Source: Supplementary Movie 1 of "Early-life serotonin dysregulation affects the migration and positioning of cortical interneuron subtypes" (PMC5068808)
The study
The authors ask whether lack of the serotonin transporter in early life, by gene knockout or by giving pregnant mice fluoxetine, affects the migration and final layer position of cortical interneurons.

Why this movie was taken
It appears to be the basic view of interneuron migration in a cortical slice, with the zones used for tracking. The printed label reads only GAD65-GFP, E17.5, so it is probably the control (placebo pellet) condition; the caption does not confirm this. GFP (white) marks GAD65-GFP+ cells, mostly interneurons derived from the caudal ganglionic eminence. Single panel, confocal time-lapse, maximal projection. Hand-drawn lines bound the marginal zone (MZ, red), cortical plate (CP, yellow) and intermediate zone (IZ, blue); SVZ (subventricular zone) is labelled at the bottom. The printed clock runs from 0 to 8 h over 49 frames, about 10 min apart. A scale bar is drawn without a value; it is probably 100 µm, as in the matching figure.

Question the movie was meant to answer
How do GAD65-GFP+ cells move within and between the MZ, CP and IZ of the E17.5 cortex over 8 h?

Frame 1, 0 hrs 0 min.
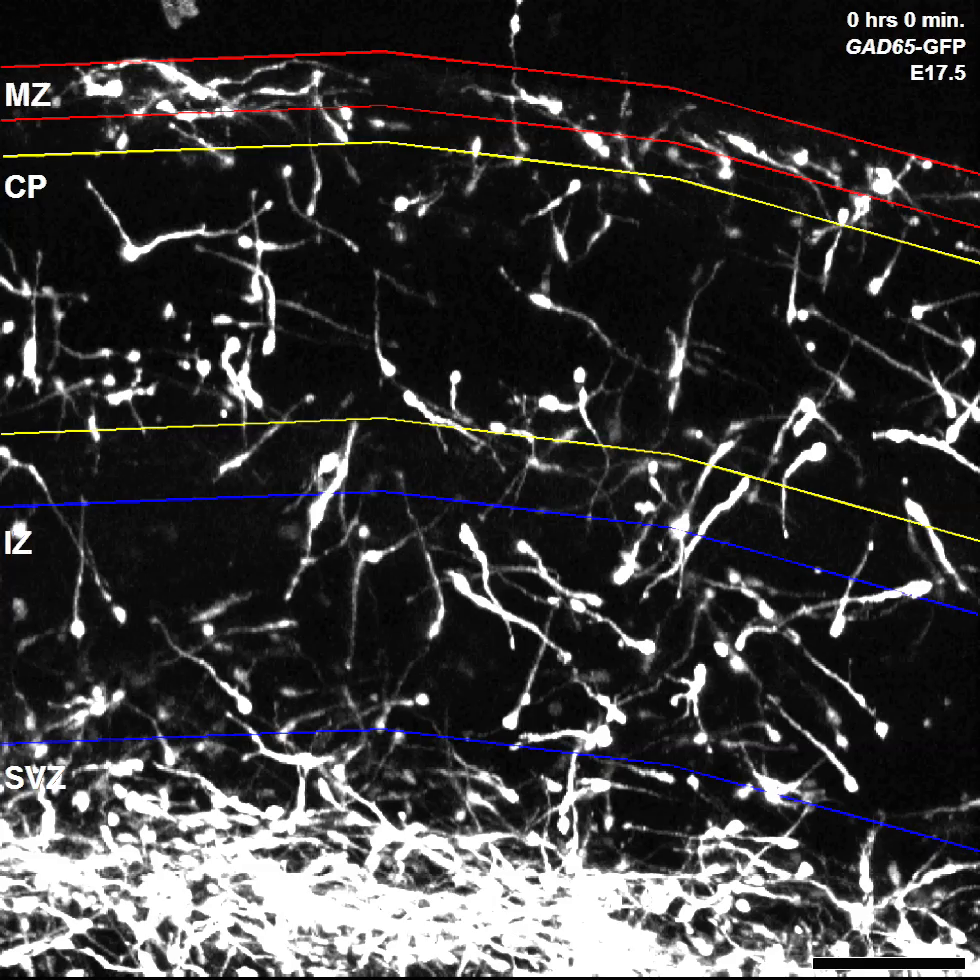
Inhibitory interneurons are crossing the wall of the E17.5 mouse cortex. GAD65-GFP marks mostly cells born in the caudal ganglionic eminence, outside the cortex. From other work, such cells enter tangentially, chiefly through the SVZ/IZ and MZ, then turn into the cortical plate to find a layer. Each extends a leading process that branches and samples guidance cues; the nucleus then jumps forward as actomyosin and microtubules pull and push it along. Serotonin can affect this motility in slices, so transporter loss or fluoxetine exposure might alter it. This movie, probably of control tissue, asks how cells move within and between zones.

All routes are already occupied. The SVZ holds a stream so crowded that its cells merge, while the MZ carries a thinner band of cells lying mostly parallel to the pia. Between them, IZ cells are spread out and often oblique or radial, as expected of cells leaving the deep stream. Many have a soma nearer the SVZ and a long process toward the pia, but others point the opposite way, so traffic may run both ways. CP cells are sparse and variously oriented, some with branched or bent processes, suggesting exploration or turning. Polarity only hints at heading; displacement must confirm it.

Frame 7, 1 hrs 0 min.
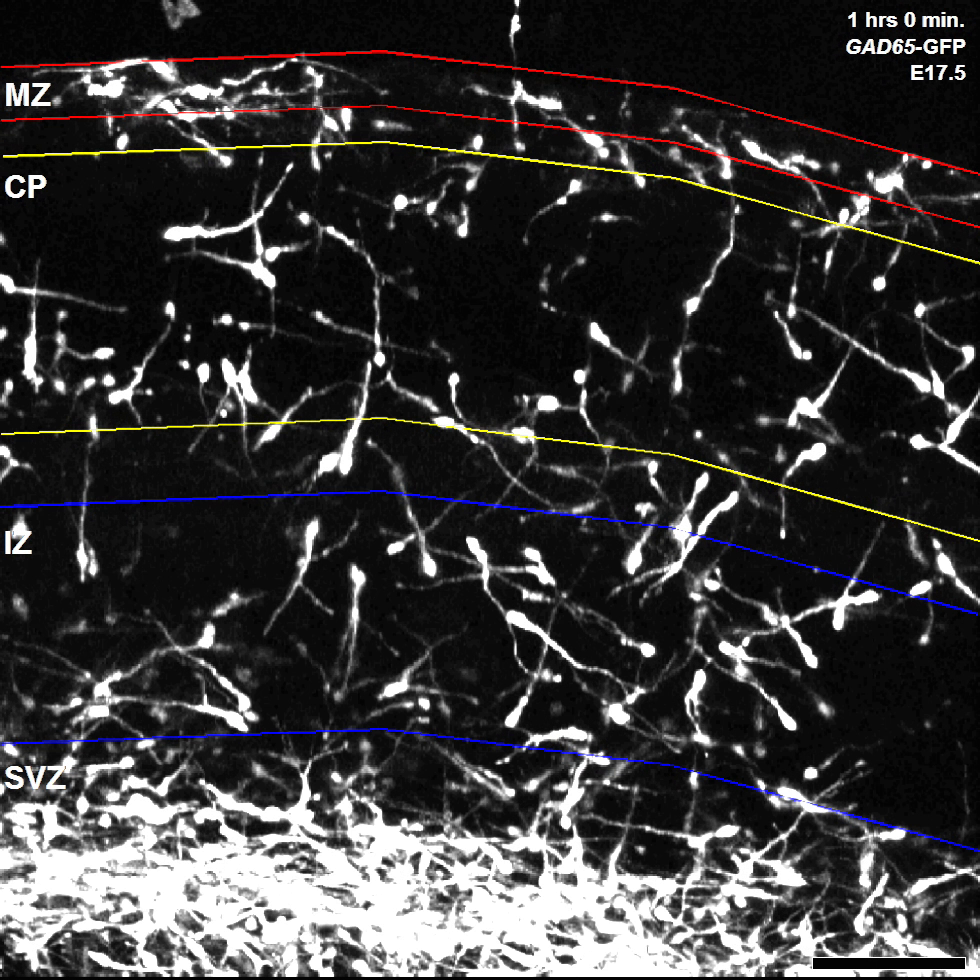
Leading-process direction now predicts travel: many interneuron somata advance along the process they had already extended. The SVZ is feeding the cortex: one cell starting just below the SVZ/IZ border follows its oblique process across it and finishes just inside the IZ. Other IZ cells climb toward the pia, including two that end side by side and a pair moving obliquely at roughly 55-65 µm/h if the bar is 100 µm.

Traffic also runs the other way. Two mid-IZ cells with processes toward the SVZ move down, one ending with its process forked, as if sampling two paths. The IZ is therefore a two-way route, not only an exit from the deep stream. In the CP, one cell moves tangentially along its bent process while others shift radially. MZ cells show less net displacement, though crowding hides individual paths.

Somata probably advance by nucleokinesis, but ten-minute sampling blurs individual jumps and pauses.

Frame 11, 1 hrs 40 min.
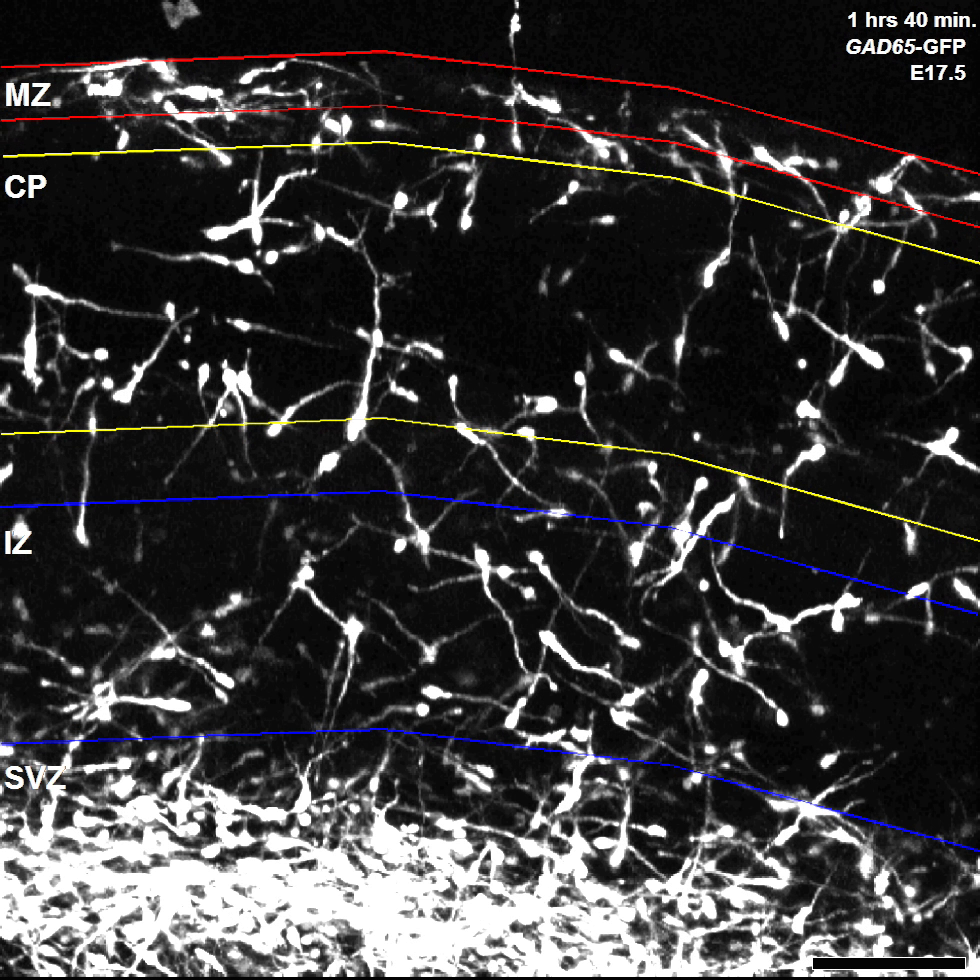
Interneurons continue to steer with branched leading processes, and the two descending IZ cells now differ. One lengthens its process across the border into the SVZ while its soma follows, slowing from about 10 to 5 µm per ten minutes (if the bar is 100 µm). A second, parallel process beside it ends with its own swelling at the top, so it more likely belongs to another cell on the same path than to a fork. The other descending cell creeps, then draws its body down to its fork in the last ten minutes and leaves a remnant behind. This stop-and-go fits nucleokinesis, in which the nucleus is pulled into the swelling ahead. Both of its branches remain, but the one leading toward its neighbour has thickened, as if favoured.

Traffic toward the pia continues too. A large cell below the CP advances up its long radial process to the CP's lower border, and an SVZ cell raises a new process toward the IZ. Within the CP, one cell follows an oblique process at roughly 55 µm/h, while others move tangentially in opposite directions, so no single cue appears to set their heading. MZ cells again show little net movement.

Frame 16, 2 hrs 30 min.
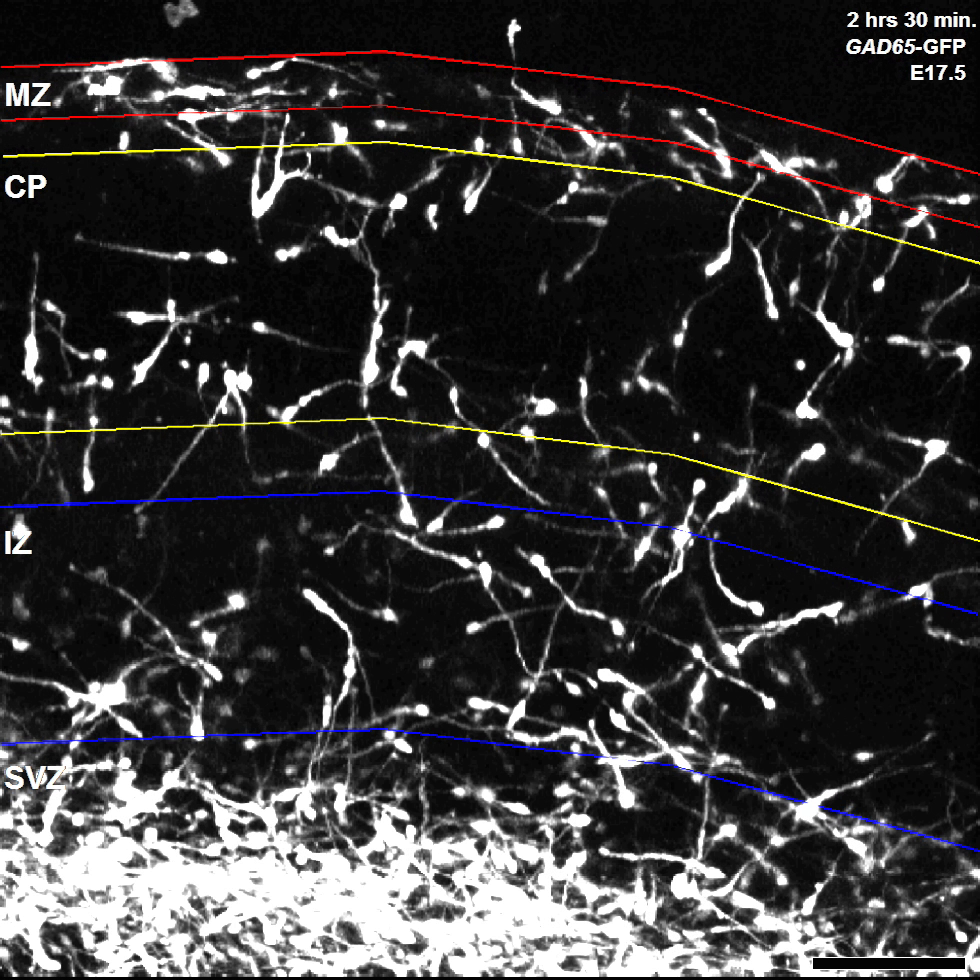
An interneuron in the IZ now chooses between its branches. The descending cell whose body had reached its fork turns into the thicker arm, toward the SVZ, while the other arm shortens and is gone within about 30 minutes. In other work, interneurons remodel their branches and then move the cell body in the selected direction (PMC7642122). Ahead of it, two somata that lay side by side separate, one sliding toward the SVZ at about 65 µm/h if the bar is 100 µm, while the other lags, so several cells share this route.

The large cell at the CP's lower border creeps about 15 µm up its radial process in 40 minutes, then advances some 13 µm in the last ten. A slow creep before a quicker step fits nucleokinesis, probably with actomyosin contraction behind the nucleus.

Exchange at the SVZ/IZ border stays two-way. One SVZ cell climbs and pushes its leading process into the IZ, while an IZ cell glides obliquely toward the SVZ at about 45 µm/h. In the upper IZ another moves tangentially at similar speed.

High in the CP, a cell that had travelled tangentially bends its front toward the MZ and its soma starts around the corner. It overlaps a second, radial cell there, so the pair resembles one forked cell. MZ cells still show little net movement.

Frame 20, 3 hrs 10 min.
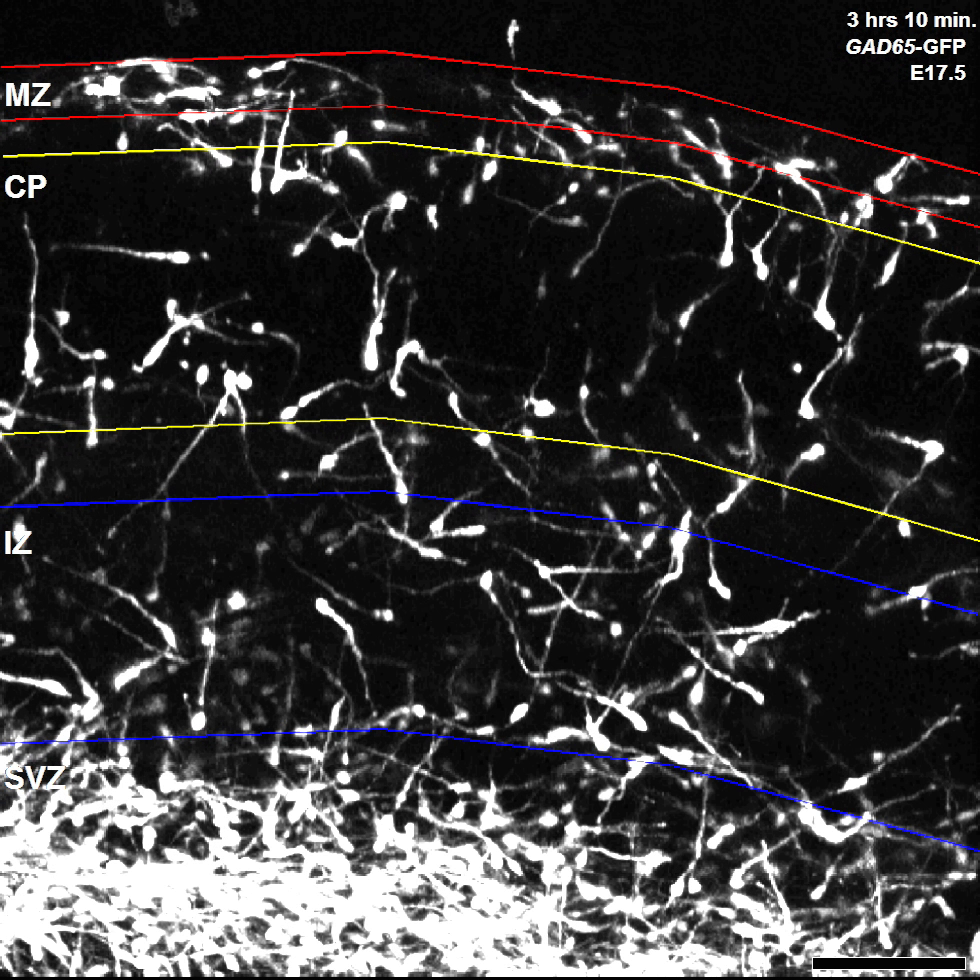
Interneurons keep exchanging between the SVZ and cortex, each advancing along a process already laid down. Two SVZ cells bring their somata across the border over these 40 minutes, at roughly 45 and 55 µm/h if the bar is 100 µm. Against them, a soma slides toward the SVZ along a process line in the deep IZ, behind one that has just entered the SVZ and ahead of a slower cell above. At least three cells therefore use this path, perhaps one common substrate.

Radial ascent continues: one upper-IZ cell reaches the IZ's outer edge, and another climbs through the narrow strip between IZ and CP to just below the CP's lower border. The large radial CP cell only inches upward after its step. Several upper-CP cells climb toward the MZ, one with a forked process. Another CP neuron stays tangential, extending its process and following at about 35 µm/h.

Beneath the MZ, the two overlapping cells now stand apart and parallel, each with a process toward the MZ. The one that arrived tangentially has therefore swung to a radial heading. MZ cells still show little net displacement.

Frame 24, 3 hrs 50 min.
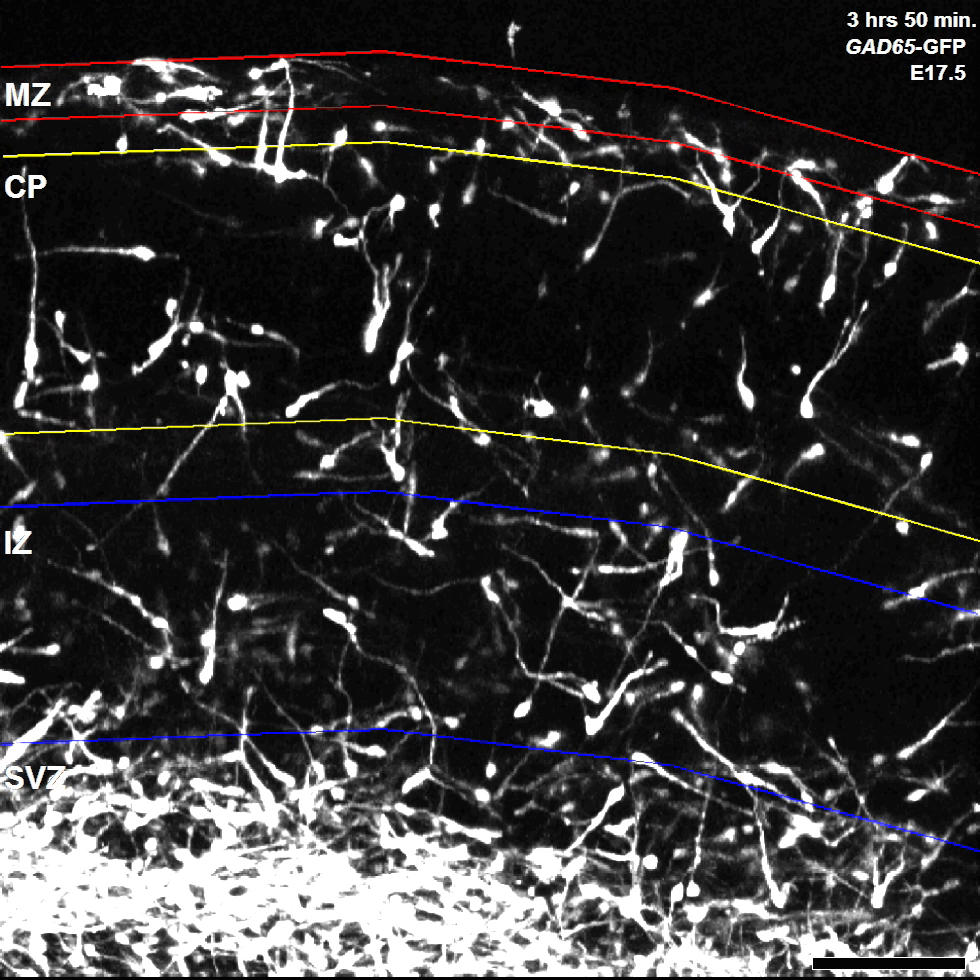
Interneurons keep exchanging between the SVZ and IZ, and the movie now shows how a cell near that border prepares a new route. One that has just crossed into the deep IZ slows almost to a stop, and a thick oblique process lengthens from its soma toward the pia, reaching roughly 60 µm if the bar is 100 µm. The cell is probably re-aiming before its nucleus moves, although another soma slides past on a bent process, so overlap makes the origin of the new process uncertain. Nearby, an SVZ cell pushes a thin process into the IZ and its soma lags behind, while another draws its soma deeper into the SVZ.

The other cell that crossed into the IZ climbs on, at about 40 µm/h, and an upper-IZ cell travels tangentially at nearly 60 µm/h. Farther out, a radial cell brings its soma across the CP's lower border. It belongs to the pair that was climbing the mid-IZ in the first hour, so it has covered about 140 µm at roughly 40 µm/h, and entry from the IZ into the CP takes hours.

Under the MZ, the two parallel cells edge upward and at least one process now spans the MZ to the pia, so some cells may enter this layer from the CP. Other upper-CP cells also rise, whereas most MZ cells barely shift.

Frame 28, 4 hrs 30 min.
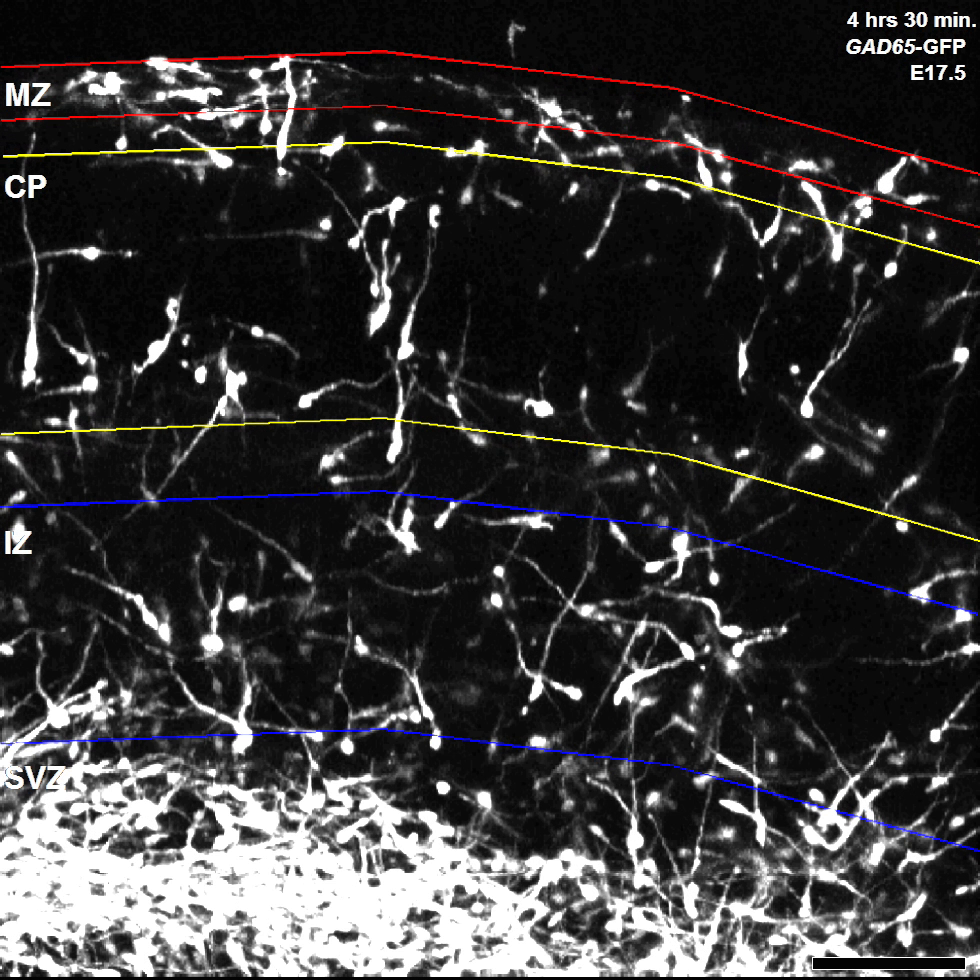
The deep-IZ interneuron that appeared to be re-aiming now commits: its soma stays nearly still at first, then follows the new process obliquely toward the pia, roughly 30 µm if the bar is 100 µm. A second soma beside it draws away along its own bent process, so two cells shared that spot and the process belonged to the climber. A neighbour holds still for about 30 minutes, then its soma seems to jump about 13 µm up its process, leaving a small remnant behind. This fits nucleokinesis, though crossing processes overlap there and the nucleus is not labelled.

At the SVZ border, a Y-shaped cell separates into two: one climbs to the IZ edge, mostly in the last 20 minutes, while the other stays deep. Another IZ soma descends along a line leading to the climber, perhaps a shared path.

One CP neuron pauses, then travels tangentially about 35 µm. Of the parallel cells below the MZ, one brings its soma close to the MZ's lower edge, strengthening the case for entry from the CP. Most MZ cells barely shift.

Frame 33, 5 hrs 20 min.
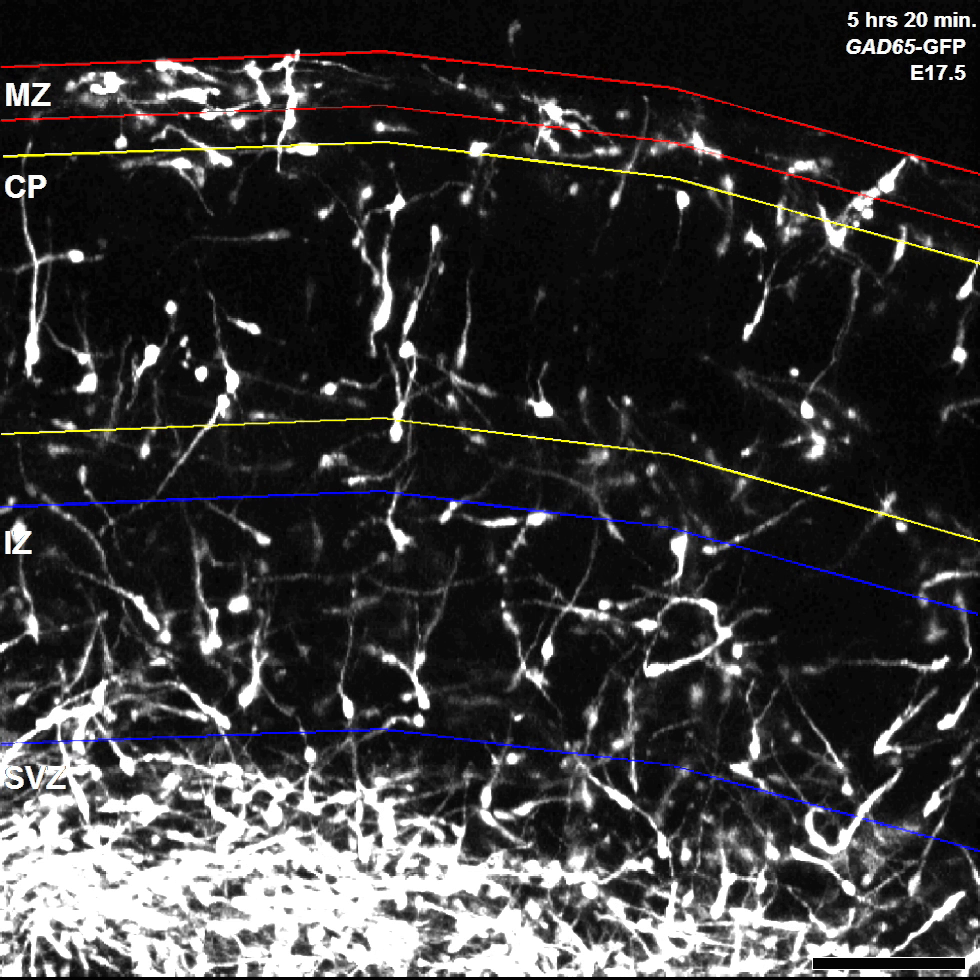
Interneurons meet at a bend in the deep IZ, where two somata together could pass for one cell turning a corner. One lying sideways slides toward the bend, covering about 20 µm in 50 minutes (if the bar is 100 µm), most of it in the last ten, and has not yet turned. The other, already on the long radial process beyond the bend, climbs some 15 µm, mainly in the last 20 minutes. Each follows a process laid down before its soma arrived, so the leading process probably sets the heading.

Output from the SVZ border continues. One cell waits on the border for about 40 minutes, then jumps roughly 20 µm up its thin process in the final ten, as expected of nucleokinesis. Two neighbours climb 25-30 µm more evenly, so not every cell pauses visibly at this sampling.

Entry into the MZ is now clearer: the side-by-side cells below it bring most of their thick bodies inside, one leaving a thin trailing process in the CP. Farther along, an upper-CP cell rises about 40 µm and its process crosses into the MZ. A nearby cell, previously horizontal, ends with a process pointing into the CP, possibly preparing to go the other way. The tangential CP neuron slows to about 15 µm/h, while another in the lower CP slides about 20 µm.

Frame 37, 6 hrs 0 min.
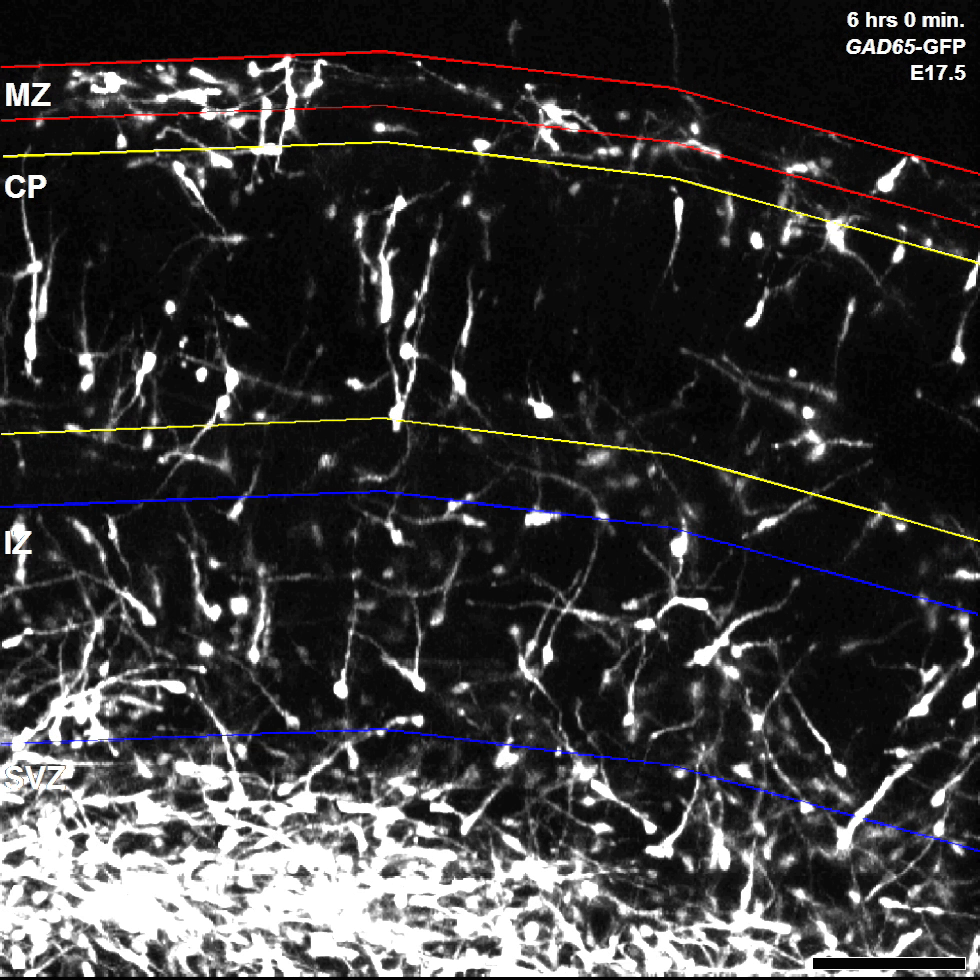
Interneurons keep leaving the SVZ while others follow curved paths within the IZ. One soma creeps up its thin oblique process to the SVZ/IZ border, crosses, then covers over half of its roughly 25 µm advance in the last ten minutes (if the bar is 100 µm), again fitting nucleokinesis. A neighbour climbs a similar distance more evenly. Another soma near the border slides about 40 µm over an arched process whose far end bends back toward the SVZ, so leaving the deep stream need not mean heading for the CP. A process stretches behind it into the SVZ, either its tail or a follower's.

A loop in the mid-IZ separates into two cells moving opposite ways: the lower one glides tangentially while its front turns toward the pia.

At the MZ, one cell now lies wholly inside, no longer linked to the CP, so its rear has probably been pulled in. Conversely, two upper-CP cells lengthen processes into the CP, strengthening the case for inward turning, though their somata barely move.

